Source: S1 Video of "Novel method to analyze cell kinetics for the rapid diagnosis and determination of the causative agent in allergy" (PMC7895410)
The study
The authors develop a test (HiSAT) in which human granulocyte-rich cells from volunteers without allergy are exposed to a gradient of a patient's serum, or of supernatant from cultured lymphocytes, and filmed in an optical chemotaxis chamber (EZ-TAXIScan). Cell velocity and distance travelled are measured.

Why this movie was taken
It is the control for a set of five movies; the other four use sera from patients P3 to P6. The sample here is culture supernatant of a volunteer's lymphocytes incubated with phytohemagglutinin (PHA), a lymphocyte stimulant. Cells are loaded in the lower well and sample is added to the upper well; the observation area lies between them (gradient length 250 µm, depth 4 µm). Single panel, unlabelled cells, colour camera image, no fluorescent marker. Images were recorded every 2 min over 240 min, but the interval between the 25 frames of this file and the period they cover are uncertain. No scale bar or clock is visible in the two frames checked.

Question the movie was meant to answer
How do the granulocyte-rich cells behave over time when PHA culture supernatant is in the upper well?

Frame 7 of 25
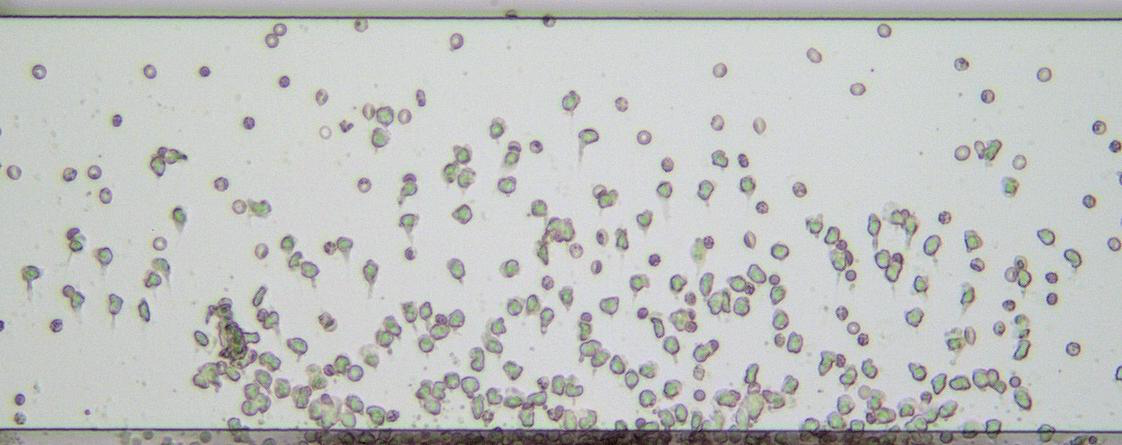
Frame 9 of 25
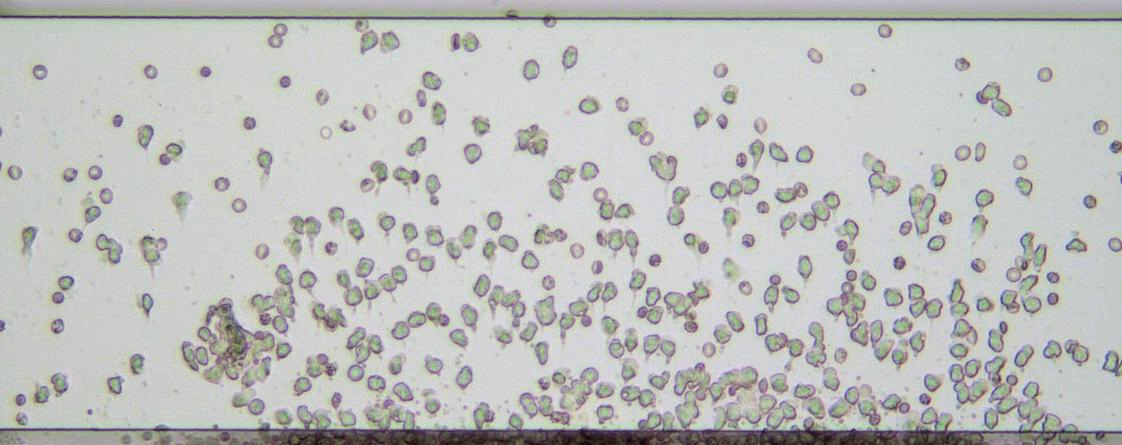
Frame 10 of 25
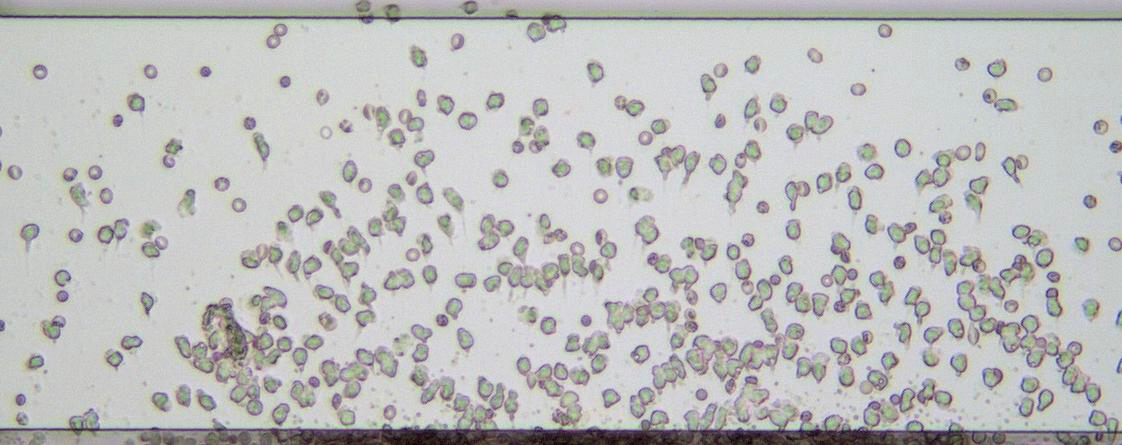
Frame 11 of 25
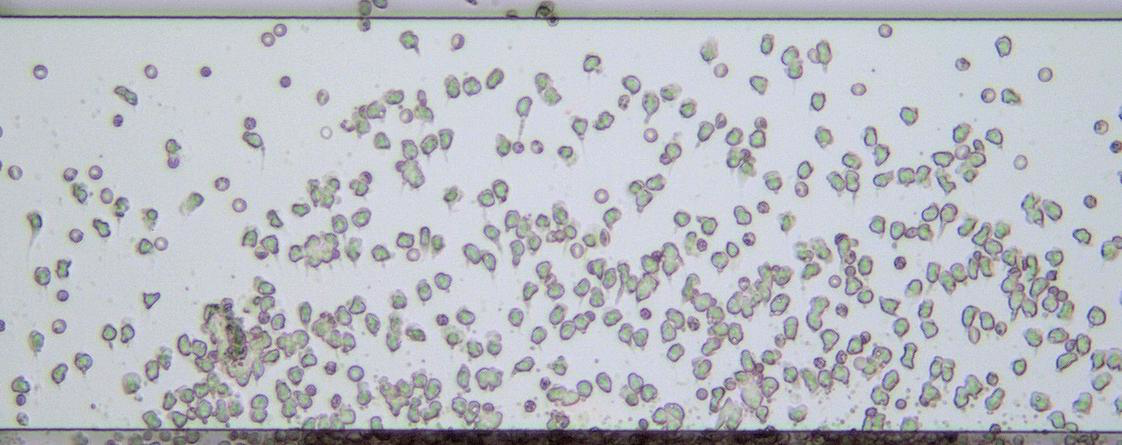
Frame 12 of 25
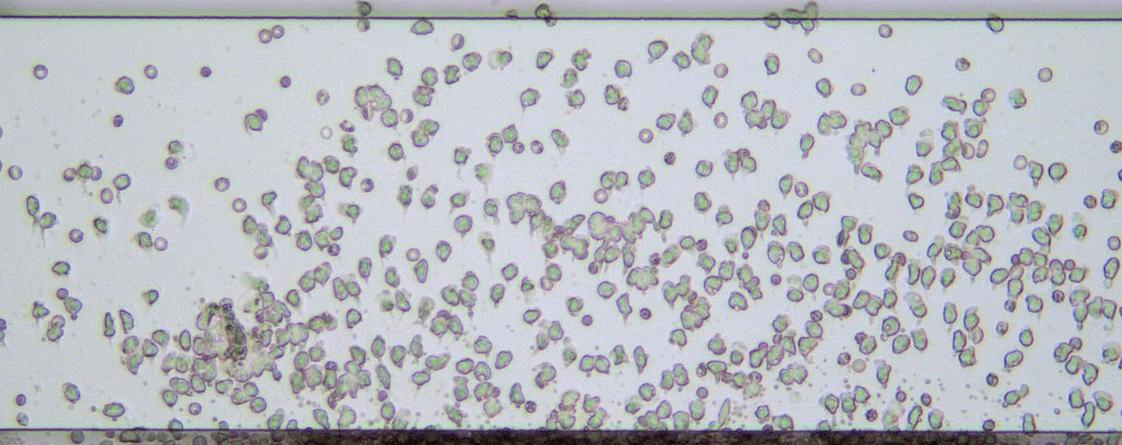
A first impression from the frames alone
A lasting granulocyte collar builds on a fixed clump while neighbours stream past. Seen: granulocytes gather around the clump from about frame 7, the collar is dense by frames 12-15, and it persists to the end although some cells leave on the source side. Most other bunches in the gap break up. Inference: this may be a second, local target competing with the upper-well cue (swarming on platelets, aggregated cells or debris), or an adhesive obstacle. Established: neutrophils can swarm through LTB4 relay. The cause is not shown here.

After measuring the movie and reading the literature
White cells ring a debris clump, lastingly
In one film of human white blood cells moving toward an attractant, cells built a dense ring round one fixed clump that was still there at the end, and whether the clump attracted them or they simply stuck to it could not be tested.

The test that would decide this finding, whether paths bend toward the clump before contact, could not be run: cells move too far between frames to be linked reliably. The nearest proxy, the direction of cell long axes, did not show attraction: no difference in frames 7-13, and in frames 14-25 a weak turn whose pointing fraction stays within the control range. No inert obstacle or receptor block exists around a clump in these movies. The cause is therefore untested.

What is seen is one clump in one movie. It sits still near the lower left while granulocytes climb toward the PHA supernatant. By eye, cells touch it from about frame 7, but coverage then is within the control range. In frames 12-13 the contact band beats all 43 control positions. In all 12 frames from 14 to 25, each band out to 36 pixels is reached by at most 2 of 43, and by frame 24 the excess reaches 80 pixels. The ring stays dense for 13-15 frames, against 5 at most elsewhere in the field to its right. The controls overlap, amount to about five independent places, and do not sample the sparse flank.

The right and lower faces fill first and the attractant-side face later. That argues against a simple upstream pile-up, but sticky cells adding to sticky cells could do it. Also against recruitment from afar, the band 36-50 pixels out was emptier than every control in frames 7-10, perhaps only because the flank is sparse.

Two of five other movies show pale-centred bunches at the lower edge without a visible clump, so dense clustering in this assay does not need one. The same ring measure found runs of 7-8 frames in S2 and 12 in S9, the latter in a red-cell pile, and missed the S3 bunch. One debris flake in S8 holds no lasting collar by eye.

The authors do not report it, and Fig 1D crops the clump out. Matching that figure by eye gives about 4 min per frame (inference). Their LTB4-receptor antibody slows migration overall, which says nothing about the clump. The supplementary PDFs were not opened.

Human neutrophils are known to swarm on large targets in vitro. I put swarm-like recruitment at about 50%, contact capture at 38%. Imaging every few seconds with inert beads and an LTB4-receptor blocker would decide.

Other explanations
1. Contact capture (adhesion, phagocytosis or sticky crowding) with no attraction at a distance, about 38%. For: source-side faces fill first, early excess only in the contact band, no clear turning of cells toward the clump. Against: the attractant-side face fills too and the excess reaches 80 px by frame 24, though cells sticking to cells could do both; the S8 flake held no such collar by eye (n=1, different material and place).
2. General crowding or late arrival on this flank, about 11%. For: no matched control for the sparse flank; controls overlap; and in other movies the same ring measure found runs of 8 and 7 frames in S2 and 12 in S9 with no clump (S9's lies in a red-cell pile), so long runs are not unique to a clump. Against: in this movie no position at x>340 lasts more than 5 frames, against 13-15 at the clump.
3. Segmentation, drift or lighting artefact, about 1%: the collar is plain by eye and drift is under 4 px.

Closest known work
Nearest, opened in passages: PMC7184738. Human neutrophils swarm on Candida clusters in vitro, with recruitment in the first 30 min then a plateau; large clusters give sustained swarms, smaller ones transient, dynamic or delayed swarms, and scattered yeast none. Same: lasting accumulation on a fixed target larger than one cell. Differs: fungal target, arrays rather than an imposed gradient. What is left as new is only the setting: one unidentified clump inside a cytokine gradient.
Abstracts only, not opened: PMC7372224 (LTB4-driven swarms at wounds); PMC9576560 (LTB4 in swarming to fungi); PMC5342050 (fMLP overriding IL-8 and LTB4); PMC4965216 (neutrophil homotypic aggregation and CD13, relevant to the adhesion rival). The 2017 swarming-array paper cited in PMC7184738 was not opened; the id I tried was a different paper.

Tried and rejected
Frame-to-frame tracking: rejected, barely better than a mirrored null. First segmentation: rejected, hole filling merged gaps; redone with a size limit. Long-axis test: none early, weak and within control range late, so counted against rather than for attraction. Sliding-ring persistence across movies: not used as a between-movie test, because it missed the S3 bunch that is plain by eye (run 0), counts red cells (S9) and cannot reach the S8 flake near the top.

